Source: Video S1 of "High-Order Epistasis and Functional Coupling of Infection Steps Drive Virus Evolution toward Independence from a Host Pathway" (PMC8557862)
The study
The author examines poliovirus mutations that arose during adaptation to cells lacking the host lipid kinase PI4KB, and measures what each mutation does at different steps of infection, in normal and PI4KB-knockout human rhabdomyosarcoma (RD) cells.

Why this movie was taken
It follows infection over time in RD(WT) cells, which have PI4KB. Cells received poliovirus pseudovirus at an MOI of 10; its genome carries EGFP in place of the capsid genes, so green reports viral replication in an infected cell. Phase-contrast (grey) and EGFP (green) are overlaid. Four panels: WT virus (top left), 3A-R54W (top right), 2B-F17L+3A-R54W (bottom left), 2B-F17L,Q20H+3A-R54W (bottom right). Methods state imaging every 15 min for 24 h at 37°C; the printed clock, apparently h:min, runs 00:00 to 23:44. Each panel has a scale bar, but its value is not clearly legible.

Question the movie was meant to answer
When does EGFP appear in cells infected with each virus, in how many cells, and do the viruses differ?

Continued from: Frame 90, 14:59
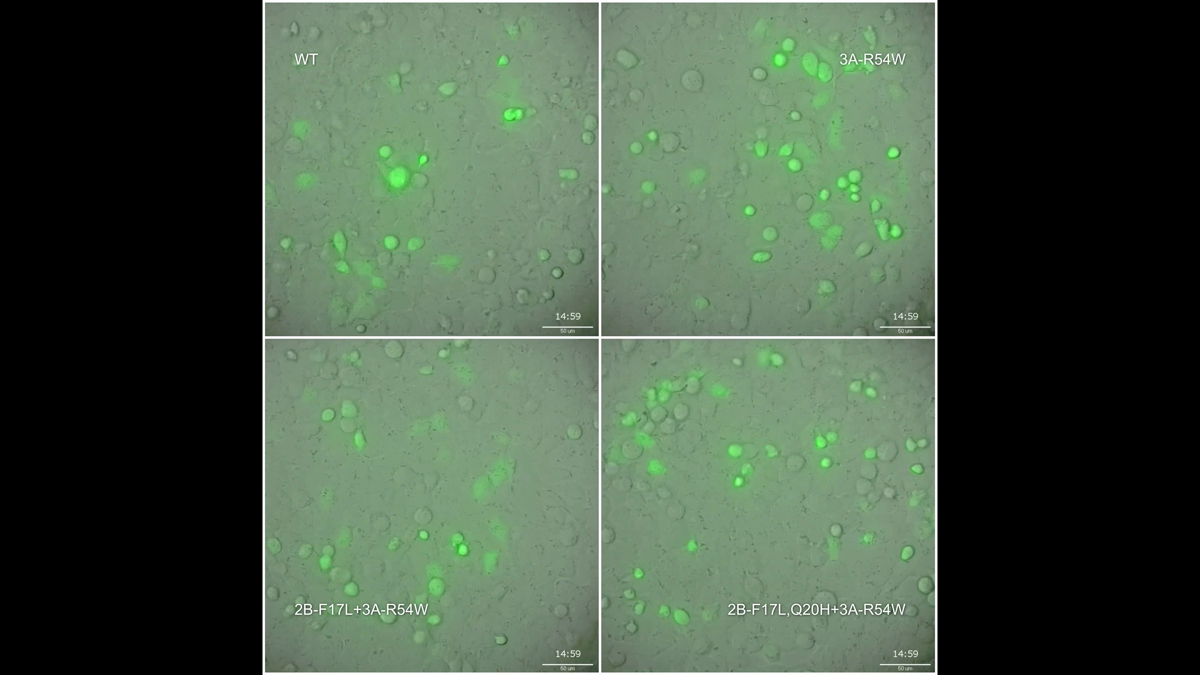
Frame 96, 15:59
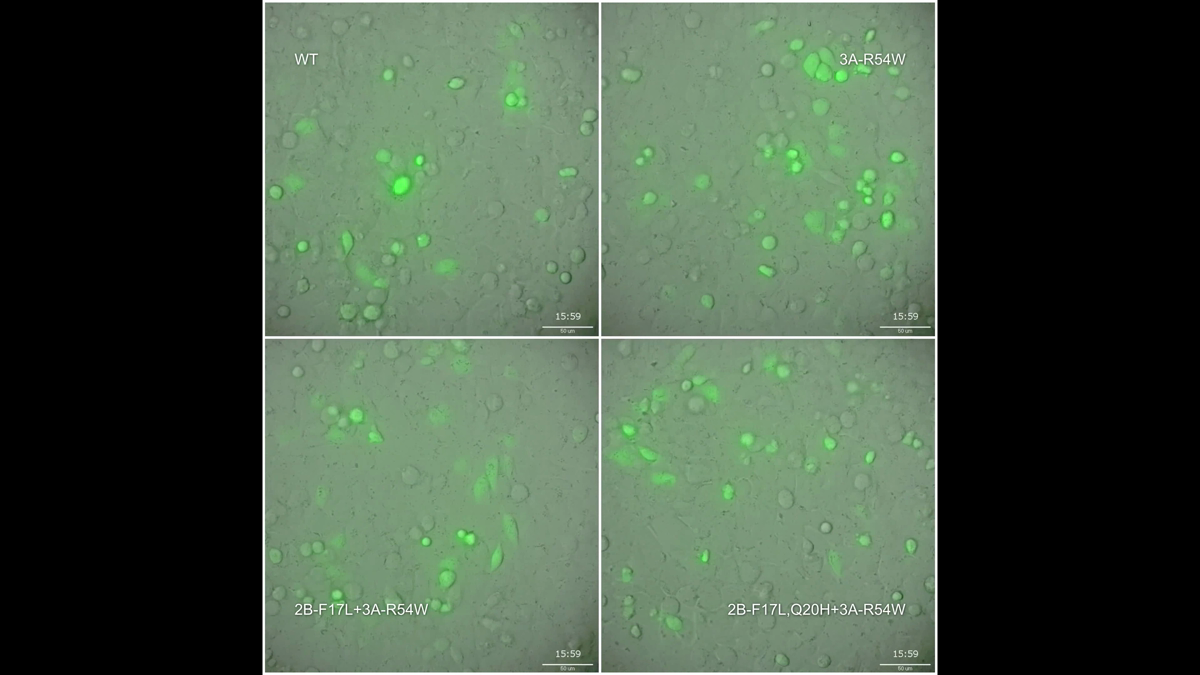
Late infection is ending cell by cell, through contraction that keeps EGFP or rupture that loses it. The giant WT cell shrinks to a compact, brighter oval between 14:59 and 15:59. Its membrane has therefore probably held while the same reporter packs into less space, so its brightening is poor evidence of more replication. Two flat, faint WT cells round up late, while a bright sphere turns ragged and dims; WT stays near twenty.

In 3A-R54W, an isolated sphere is bright at 15:29, dimmer at 15:44 and only a faint remnant at 15:59, as expected of lysis. One of two neighbouring flat cells fragments by 15:44, but the other stays spread, so even neighbours are not in step.

Death now outpaces new starts for the Q20H virus: its paired cells fade almost to background and another becomes a ragged remnant, bringing it to about twenty-five. The 2B-F17L+3A-R54W cells lag: near twenty remain positive, and spread ones are only now narrowing into spindles, probably as adhesion fails.

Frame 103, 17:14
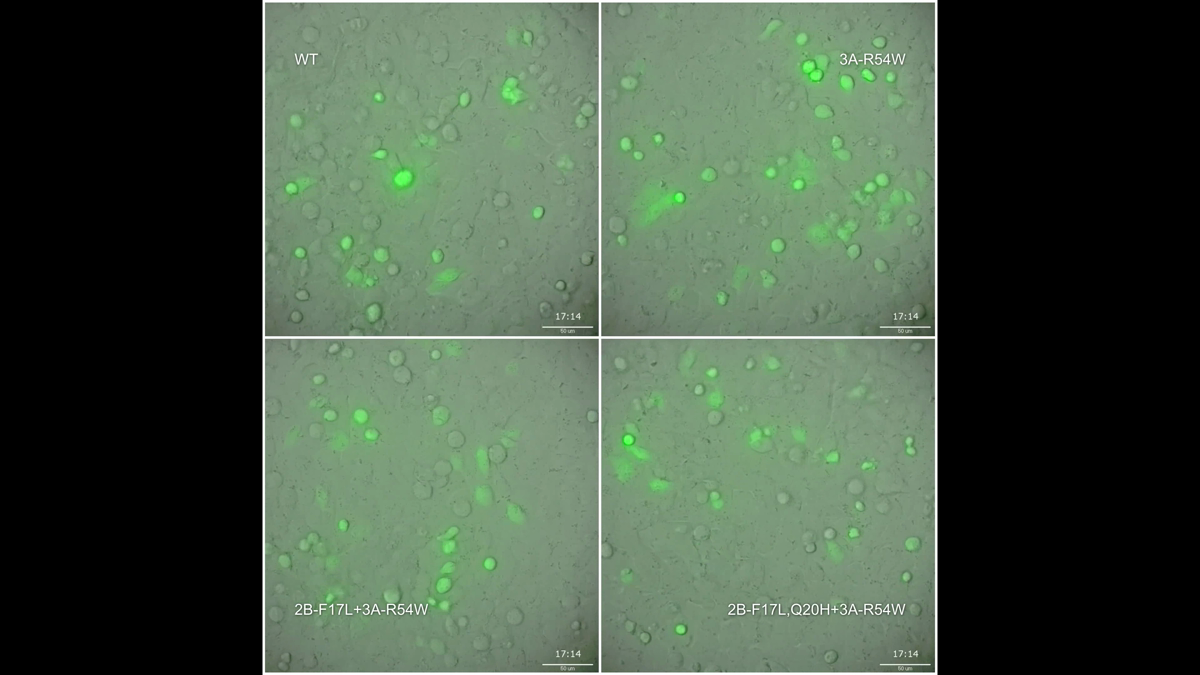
Late replication and terminal damage now run side by side within single monolayers, best seen in 3A-R54W. Next to one infected cell, a flat cell brightens from a faint haze at 15:59 to a plainly EGFP-positive, elongated body by 16:59, while its neighbour becomes a tight, bright sphere. Without capsid genes, this is probably a slow first infection reaching amplification, not spread. Meanwhile a bright oval cell near the right edge holds its EGFP to 16:44, turns ragged by 16:59 and is nearly empty at 17:14, as membrane rupture predicts. The large angular cells in the upper cluster also round up into spheres.

WT stays near twenty: one sphere fades to a faint remnant by 17:14, but the giant cell keeps its EGFP.

In the Q20H virus, a flat cell contracts into a sphere by 16:59, and a compact cell disappears by 17:14, by lysis or detachment. 2B-F17L+3A-R54W still lags in shape: one spindle rounds up by about 16:44, but others remain spread. Its count, now near twenty-five, is passing that of WT.

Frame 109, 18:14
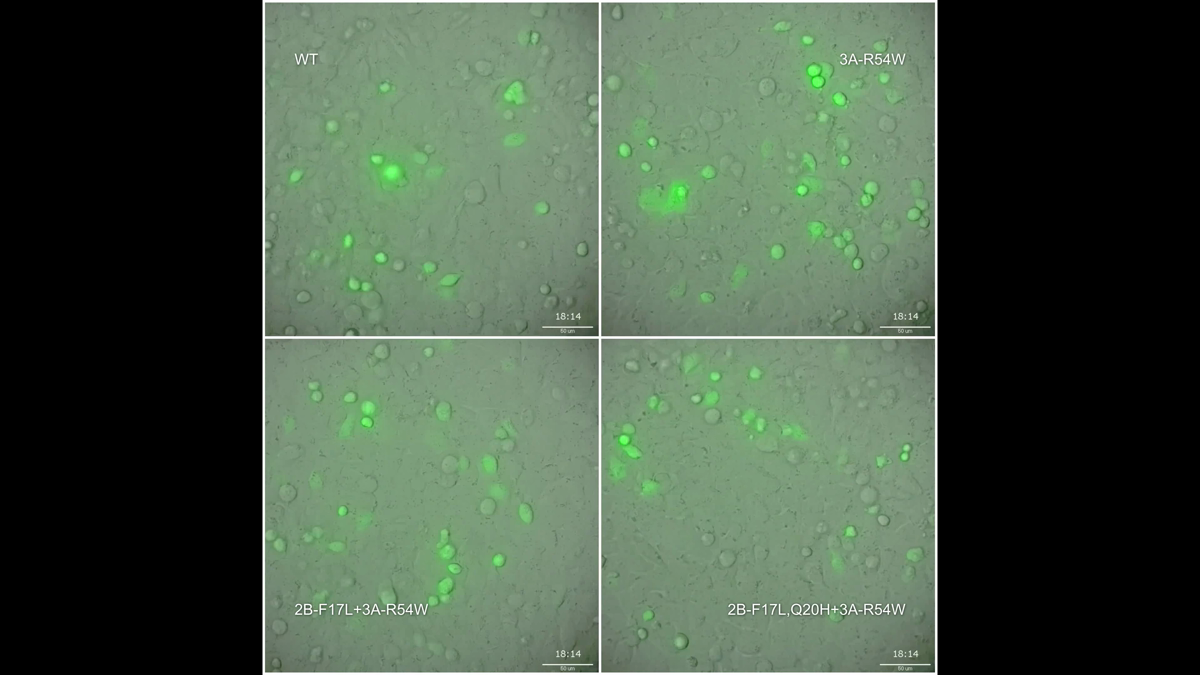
Membrane failure is now reaching cells that had kept their EGFP for hours, while slow infections still reach amplification. In the Q20H virus, an isolated bright sphere turns ragged by 17:29 and is smooth and still EGFP-positive at 17:44, but by 18:14 it is a swollen, much paler round body. Swelling with loss of EGFP fits a failing membrane better than detachment, because the body stays. A 3A-R54W sphere beside the upper cluster likewise fades to a remnant by 18:14. The giant WT cell loses its sharp rim after 17:14 and looks hazy, but its total EGFP does not fall, so it is probably out of focus or changing shape rather than leaking.

Meanwhile a faint flat WT cell below the upper cluster becomes plainly positive. The late 3A-R54W cell brightens, then shortens from an elongated to a broader, still flat body by 18:14; blebbed neighbours of a contracting patch again smooth into intact spheres.

2B-F17L+3A-R54W holds near twenty-five positive cells and now clearly exceeds WT, which is below twenty. Its spread cells are shortening into ovals, so rounding is catching up, and most of them still hold their EGFP.

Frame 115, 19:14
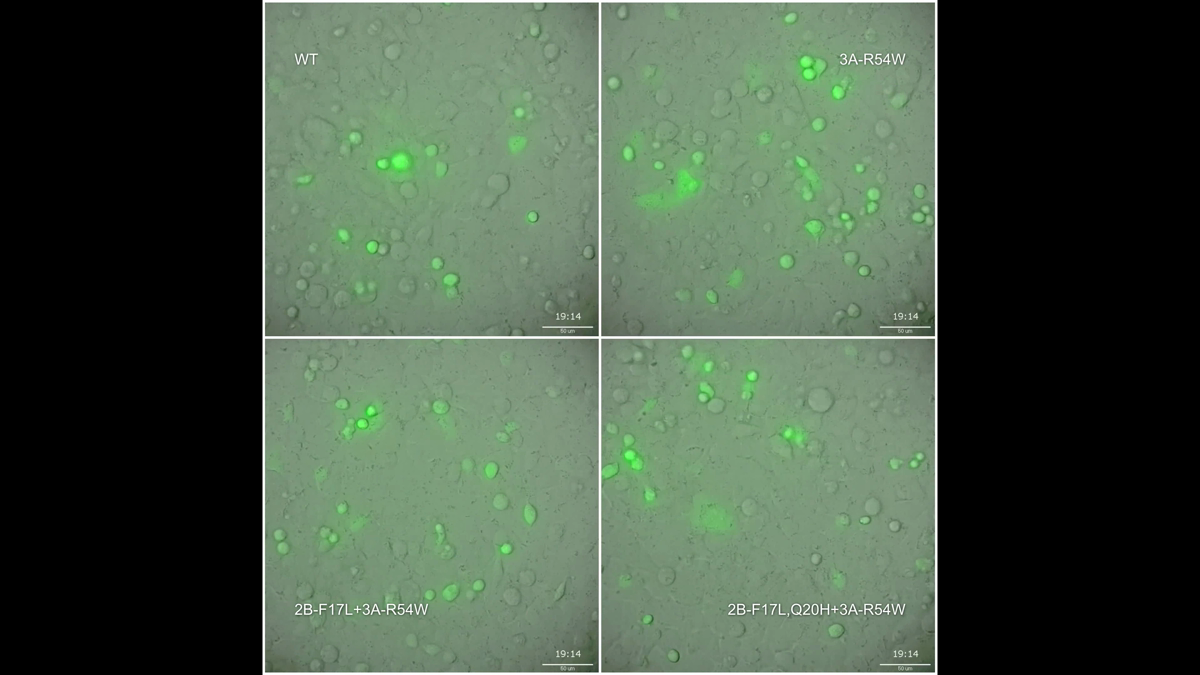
Late infected cells are still splitting between rounding with EGFP kept and membrane failure with EGFP lost. The giant WT cell is again a smooth, bright sphere by 18:59 with its EGFP undiminished. A WT spindle rounds up by about 18:59, but the large lumpy cell near the right edge dims, leaving only a smaller EGFP-positive body nearby; WT is just under twenty.

In the Q20H virus, a flat cell contracts into a compact body, and one of two neighbouring cells fades away by 18:59. A broad, diffuse patch emerges at about 18:44 and strengthens by 19:14, perhaps a large, flat cell amplifying very late, though a floating, out-of-focus cell could look similar.

The flat 3A-R54W pair finally narrows, probably as adhesion weakens. In 2B-F17L+3A-R54W, one oval becomes compact and bright while a chained cell turns ragged by 18:59 and by 19:14 is a granular, nearly EGFP-free body, so lysis continues in this slower infection too.

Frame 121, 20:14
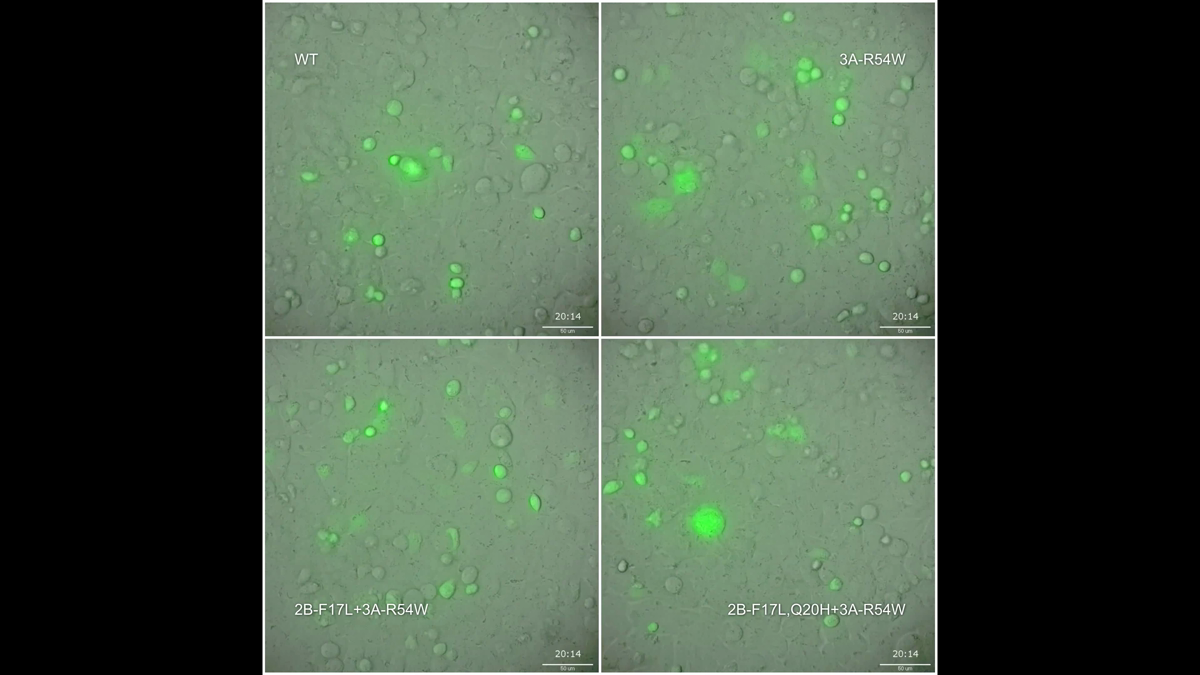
Replication can still surge about 20 h after infection. The broad Q20H-virus patch stays in place, brightens steadily and draws into a smaller disc, the brightest object in its panel by 20:14. A drifting cell is now less likely than a large, very slow cell that finally amplified its genomes, about 90 min after first standing out. Its total EGFP about triples between 19:14 and 20:14, far more than contraction alone could give.

Most other infected cells are losing EGFP. In the Q20H chain, one bright cell is ragged and pale by 19:44, and two neighbouring cells turn blurred and lobed by 20:14, though still EGFP-positive. Lysis is also clear in 2B-F17L+3A-R54W: a bright sphere dims by 19:29 and is only a pale, granular ghost at 19:59. Cells near the left edge vanish too, holding this slowest infection in the low twenties, while its spindle keeps shortening with EGFP retained.

The giant WT cell becomes irregular and broader by 20:14, but its total EGFP is unchanged, so its membrane has probably not failed. The flat 3A-R54W pair contracts into hazy patches.

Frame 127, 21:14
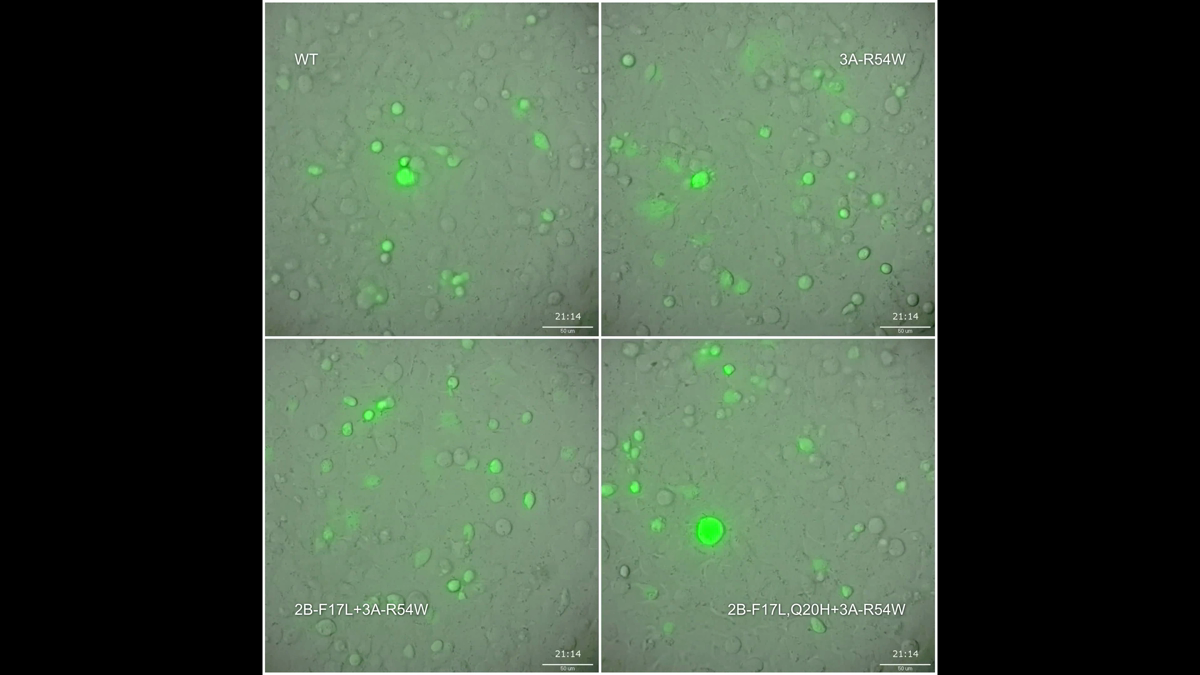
Slow infections are completing contraction while older ones lose EGFP. The Q20H virus's late surging cell has drawn into a sharply bounded sphere by 20:29 and stays intensely EGFP-positive, so its membrane is probably still intact. This supports one large, late-replicating cell over floating debris. Of its two blurred neighbours further up the field, one is lost by 20:29 and the other rounds into a compact EGFP-positive cell by 20:59.

In 3A-R54W, the flat pair splits: one cell gathers into a bright, blebbed body by 21:14, while its neighbour remains spread. A faint cell also tightens into a sphere, and two dim flat cells below round up. Losses exceed these changes: the upper trio of bright spheres is largely gone by 20:29, by lysis or detachment, and the count drops to about twenty-five.

The giant WT cell is again compact and bright by 20:59. A smaller WT sphere, ragged at 20:29, is gone by 21:14.

2B-F17L+3A-R54W changes little; its spindle keeps EGFP and the count stays near twenty-five, now well above WT.

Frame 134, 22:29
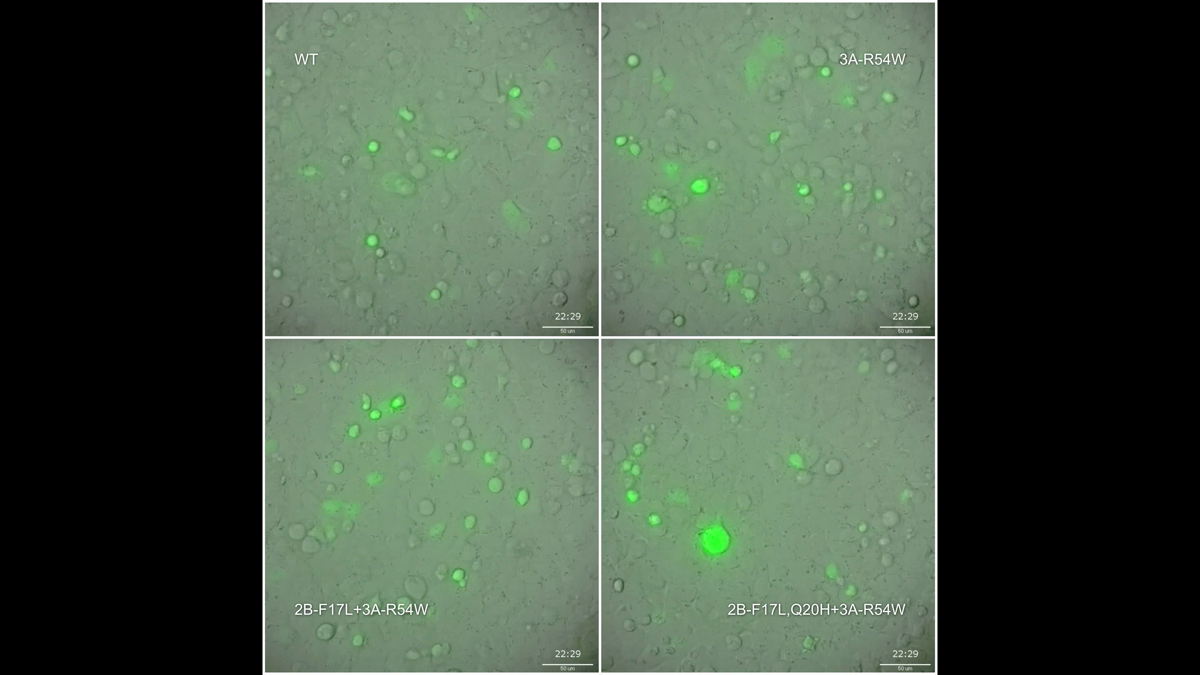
The giant WT cell has finally lost most of its EGFP. It is still intensely bright at 21:29, but by 21:59 a much paler body lies in its place, and by 22:29 only a faint, flat oval remains. After about twelve hours with its EGFP held, total signal roughly halves between 21:29 and 22:14, and the persisting body makes leakage through a failed membrane likelier than detachment. The lower WT cluster also dwindles to one small sphere, leaving about a dozen positive cells. Even so, a flat WT cell emerges faintly by 21:59 and strengthens, probably a very slow first infection, and a spindle rounds up by 22:29.

In 3A-R54W, the bright blebbed cell smooths into a compact body while its spread neighbour now contracts and blebs. The Q20H virus's late sphere stays intensely positive, though its rim roughens, perhaps early blebbing.

2B-F17L+3A-R54W still has twenty to twenty-five positive cells, about twice as many as WT. This reflects later infection and death, not better replication.

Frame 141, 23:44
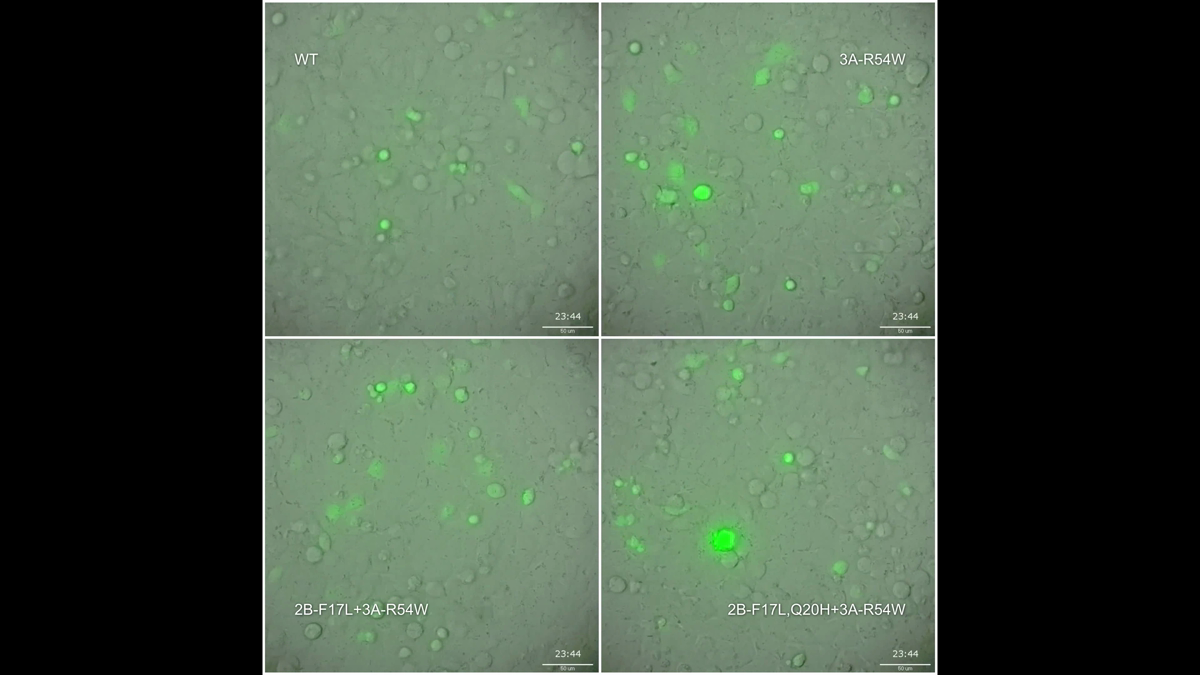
The single-round infections end the movie in contraction and lysis, with survivors still out of step. The Q20H virus's late-surging cell shrinks after 22:44 into a smaller, blebbed body by 23:14, yet is still intensely EGFP-positive at 23:44 with no drop in its total signal, so its membrane has probably not failed. Cells along that monolayer's left edge instead fragment and dim from about 22:59.

WT falls to about ten positive cells, although its latest flat cell stretches into a spindle by 22:59. In 2B-F17L+3A-R54W, a bright cell is ragged and dim by 22:59 and then largely lost; fifteen to twenty remain. 3A-R54W keeps near twenty, and one cell of its flat upper patch contracts by 23:44.

Overall, WT and 3A-R54W start earliest, F17L with R54W slows infection by hours before its numbers approach the others, and adding Q20H restores the pace of spread through the population of first infections but not the earliest onset. Single fields leave dose and cell density as alternative explanations.

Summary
Poliovirus genomes entering RD cells must be translated, build replication organelles and copy their RNA before EGFP becomes visible. Without capsid genes, later starts should be slow first infections rather than spread. No cell was EGFP-positive at 00:00. WT cells were distinct by 03:14, 3A-R54W cells were faint at 03:29 and clear by 03:59, one 2B-F17L+3A-R54W cell showed at about 04:29 and 2B-F17L,Q20H+3A-R54W cells at about 04:59. Individual cells brightened over about an hour, then lost their flat shape (within about an hour in early WT cells, later in 2B-F17L+3A-R54W), probably as viral proteases undid adhesion and cytoskeleton. Contraction also concentrated EGFP, so brightness overstates synthesis. From about 09:44 some WT cells turned ragged and lost EGFP, probably through membrane rupture, as GFP leaks from lysing poliovirus-infected cells in other work (PMC11598947). Similar losses were clear in 3A-R54W by 11:30, and in the Q20H virus and 2B-F17L+3A-R54W by about 14:45. New starts continued beside these deaths, even after 18 h. WT therefore fell from about thirty-five positive cells at 08:59 to about ten at 23:44.

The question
The movie answers partly. Onset runs from about 3 h (WT) to 5 h (Q20H virus). At 08:59, WT has about thirty-five positive cells, 3A-R54W and the Q20H virus about twenty-five each, and 2B-F17L+3A-R54W about ten. By 14:00 the last has twenty to thirty, depending on how many faint cells are included, against about thirty for 3A-R54W and the Q20H virus; from about 17:00 it exceeds WT, which is dying. In cells with PI4KB, F17L with R54W thus mainly slows infection, any loss in final numbers is small and uncertain, and Q20H restores the pace but not the earliest onset. Later counts mix new starts with death. The 15 min lead of WT over 3A-R54W is not meaningful: in the companion movie of the same cells, 3A-R54W first shows at about 04:00, half an hour later than here. That movie also holds 2B-Q20H+3A-R54W, which starts with 3A-R54W, so the delay probably follows F17L. In the PI4KB-knockout companion, WT shows no EGFP in 24 h and the Q20H virus starts first, at about 6 h, so EGFP does report replication and Q20H matters more without PI4KB. One field each, without dose checks, cannot establish cause.

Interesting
1. Onset varies by many hours within one virus, and most cells stay dark despite MOI 10. Genomes may often fail or start copying late, or cells may restrict them. The spread is clear; its cause is not. Single-molecule RNA FISH after live imaging could separate poor entry from stalled replication.

2. Two unusually large cells became intensely EGFP-positive: one WT cell by 08:59, which kept its total EGFP for about twelve hours and then lost at least half of it after 21:29, and one Q20H-virus cell after 18:44, whose total tripled within an hour and was still high at 23:44. Large or polyploid cells may supply more membrane and ribosomes. This is a guess from two cells; integrated EGFP could be compared with cell volume and DNA content.

3. Blebbing was sometimes reversible: several ragged cells smoothed and kept EGFP, while others lost it within 15–30 min, and one smoothed first and then swelled and paled. Contraction and membrane rupture may therefore be separate steps. I am fairly confident about the shapes, less about rupture, since defocus can mimic dimming: the giant WT cell twice looked hazy without losing total signal. A membrane-impermeant DNA dye, with caspase or necroptosis inhibitors, would test this.

